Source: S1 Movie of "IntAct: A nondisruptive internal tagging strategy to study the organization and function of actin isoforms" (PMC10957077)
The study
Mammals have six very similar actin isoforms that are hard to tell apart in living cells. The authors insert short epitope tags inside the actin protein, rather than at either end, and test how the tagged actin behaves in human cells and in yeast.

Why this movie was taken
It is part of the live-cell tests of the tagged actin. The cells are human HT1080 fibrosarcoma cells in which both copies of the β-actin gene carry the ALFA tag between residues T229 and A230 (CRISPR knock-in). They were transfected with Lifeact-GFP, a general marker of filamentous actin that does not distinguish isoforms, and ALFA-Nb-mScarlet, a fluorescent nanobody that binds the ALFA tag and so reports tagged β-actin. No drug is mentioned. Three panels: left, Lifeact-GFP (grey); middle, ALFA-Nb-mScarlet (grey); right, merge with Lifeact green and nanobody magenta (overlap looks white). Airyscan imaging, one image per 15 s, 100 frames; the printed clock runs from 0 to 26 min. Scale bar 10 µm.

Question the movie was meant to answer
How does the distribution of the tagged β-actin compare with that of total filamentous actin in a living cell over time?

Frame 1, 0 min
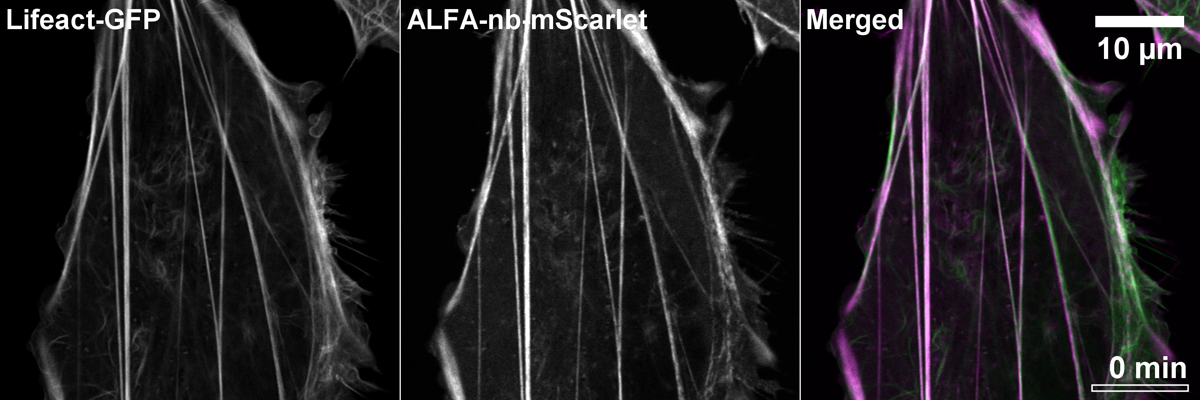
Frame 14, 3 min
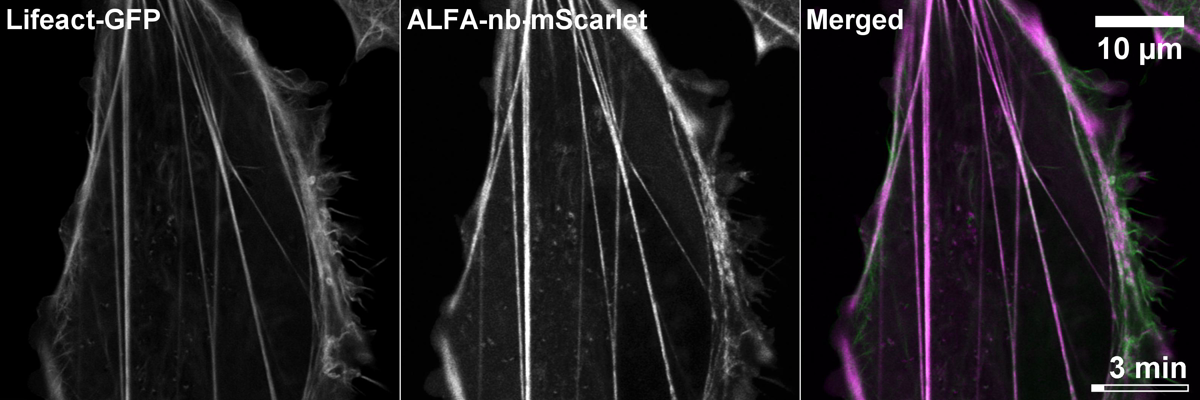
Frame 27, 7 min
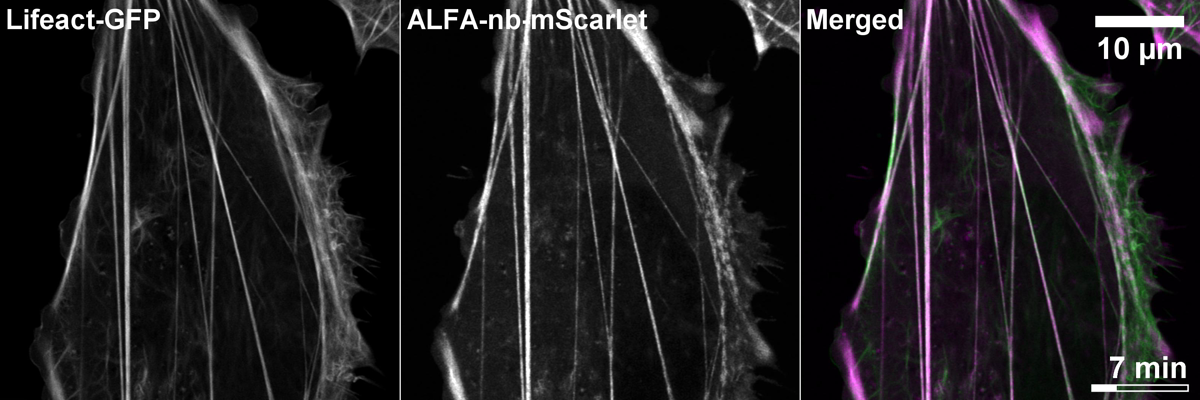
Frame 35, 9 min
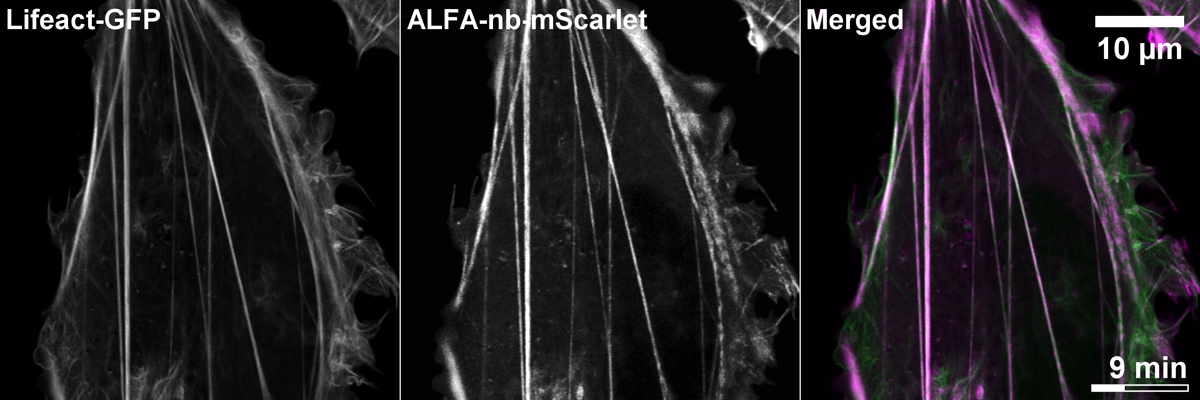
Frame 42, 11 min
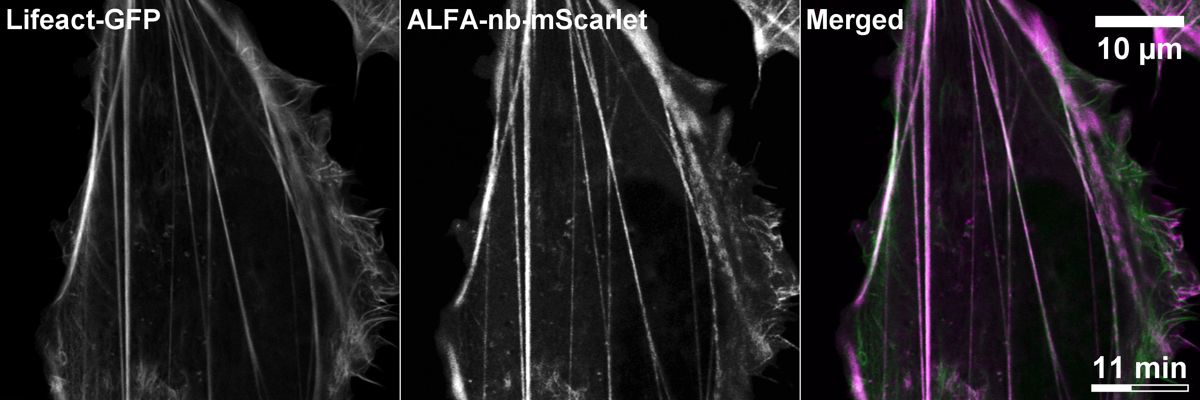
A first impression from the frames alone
Lifeact dominates loose mesh while the β-actin nanobody dominates bundles throughout, including in slow structures. The frames show the same split on both sides of one cell for 26 min: mesh is Lifeact-rich, and stress fibres and thick edge bundles are nanobody-rich. Much of the mesh and most fibres move slowly, so the roughly 7 s delay between channels cannot explain it. A global display change cannot either, because both states coexist in single frames. Inference: the mesh may contain less β-actin (for example more γ-actin). Equally, crosslinkers or other side-binding proteins may change Lifeact binding or access to the T229/A230 tag. The compact marginal cluster at 22 min, strongly labelled by both probes, shows that the split is not absolute.

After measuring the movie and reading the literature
Live nanobody favours stable bundles over loose mesh
In the one living cell filmed with both probes, a nanobody marking β-actin lit long central fibres about three to six times more, relative to the general actin probe Lifeact, than it lit the loose mesh near the cell edge; fixed cells in the same paper rank structures the other way, so the difference may come from the probes rather than from where β-actin is, but that cause is untested.

What the claim most needs is missing: a fluorophore swap, z-data, live tagged γ-actin, and the same cell fixed and restained. None can be run from the deposited movies. The count is one cell of one with both probes.

In that cell the split is real. At equal Lifeact brightness the central fibres carry more nanobody than the margin mesh in 99 of 99 frames (median fold 3.1). With cytosol subtracted, nanobody per Lifeact is 3.4 times higher in central fibres than in right-margin mesh and about 6.5 times higher than in the left fan, against 1.2 between two parts of the same fibres. Without subtraction it is only 1.3, so direction is firm and size is not.

The movie carries a processing step not named in the Methods passages I read: the nanobody histogram is nearly identical in every frame, as histogram-matching bleach correction would give. Nanobody trends over time are unsafe; within-frame comparison, present at frame 1, survives. So does averaging Lifeact across the sequential lag.

The first reader's wording needs narrowing. Edge cables are not uniformly nanobody-rich: the left cable is near 1.0 and the central bundle 1.7. The right-hand split shrinks during the movie. In mesh the two textures also differ.

Cause is inferred. A β-actin-poor mesh is the tempting reading, but in the paper's fixed cells the same tag, against phalloidin, is relatively low in stress fibres and high in lamellipodia and filopodia. That points to the probes: a nanobody that hardly lets go against a peptide exchanging in half a second, perhaps with Lifeact competing with myosin. I give this about 50%. Against it: within mesh, persistence predicts nothing, and slow mesh stays low; the paper's yeast nanobody loses unbranched cables, the opposite direction; a nanobody-expressing cell in S9 looks like its phalloidin image; and the fixed lamellipodia are not this mesh. A focal offset between colours remains open. The three single-probe movies agree in direction but are unmatched single cells.

The paper shows this cell in S8 and reports only Pearson above 0.8. Slow actin probes are already known to favour stress fibres. I judge this a new case of a known kind, useful as a caution: ratios of live nanobody to Lifeact in this cell should not be read as an isoform map without those controls.

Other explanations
(1) Axial colour offset or focus, about 20%. For: single plane, two emission bands, wide adhesion-like edge patches nanobody-rich, slope gap shrinking at coarse scales, right-hand fold weakly tracking the nuclear shadow (r 0.38, 45 frames, both trending). Against: curled margin structures can be nanobody-rich; fibres sharp in both channels differ about twofold. Not excluded.

(2) Real isoform difference, mesh poor in β-actin (for example γ-rich), about 15%. For: tag is β-specific and nanobody is diffuse in parental cells (S9). Against: fixed tagged cells and isoform antibodies show relatively more β in lamellipodia and filopodia. Open for this mesh, which was not measured in fixed cells.

(3) Lifeact lowered on stress fibres as the sole cause, about 10%. For: site overlap with myosin. Against simple saturation: brightness beta 0.03.

(4) Display scaling, histogram matching, sequential acquisition, thickness or unbound probe as the main cause, about 5%. Matched-Lifeact result 99 of 99 frames, presence at frame 1 and lag averaging speak against it; the drop to 1.29 without background subtraction shows unbound probe affects the size.

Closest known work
Nearest: PMC10976963 (opened), DARPin actin probes. Same: fast exchangers and Lifeact label lamellipodia, slow binders and SiR-actin favour stress fibres, SiR-actin's pattern changes when added to fixed cells. Differs: those bind filaments; here a nanobody binds a tag built into β-actin. What is left as new is only the instance: live ALFA-nanobody against Lifeact by structure in one IntAct cell, running opposite to the paper's fixed ranking.
PMC7360965 (opened): Lifeact site overlaps myosin and cofilin sites; no tag nanobody.
PMC6764986 (opened): NbALFA about 26 pM, slow dissociation; no actin.
PMC13262867 (opened by keyword): IntAct expansion microscopy; yeast cables better detected after expansion, attributed to tag access; mammalian structures all labelled; no live nanobody/Lifeact ratio in the passages read.
PMC7688639 (abstract only): actin-binding domains sorted by filament conformation.

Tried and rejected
Display change as the cause: rejected by the matched-Lifeact test, 99 of 99 frames. Time lag: averaged, split remains. Brightness: no relation. Pure filament age: no relation within mesh. Fan N/L rising 0.21 to 0.44 after frame 63: not used, nanobody frames are histogram-matched. Focus drift: r 0.38, inconclusive. A 62 px registration value along the uniform fibre axis: failed fit, discarded. Dim-fibre N/L 1.6-3.5 over three frames: unstable, not used. Searches for the original single-molecule probe-flow studies did not return them; known only as citations in PMC10976963.

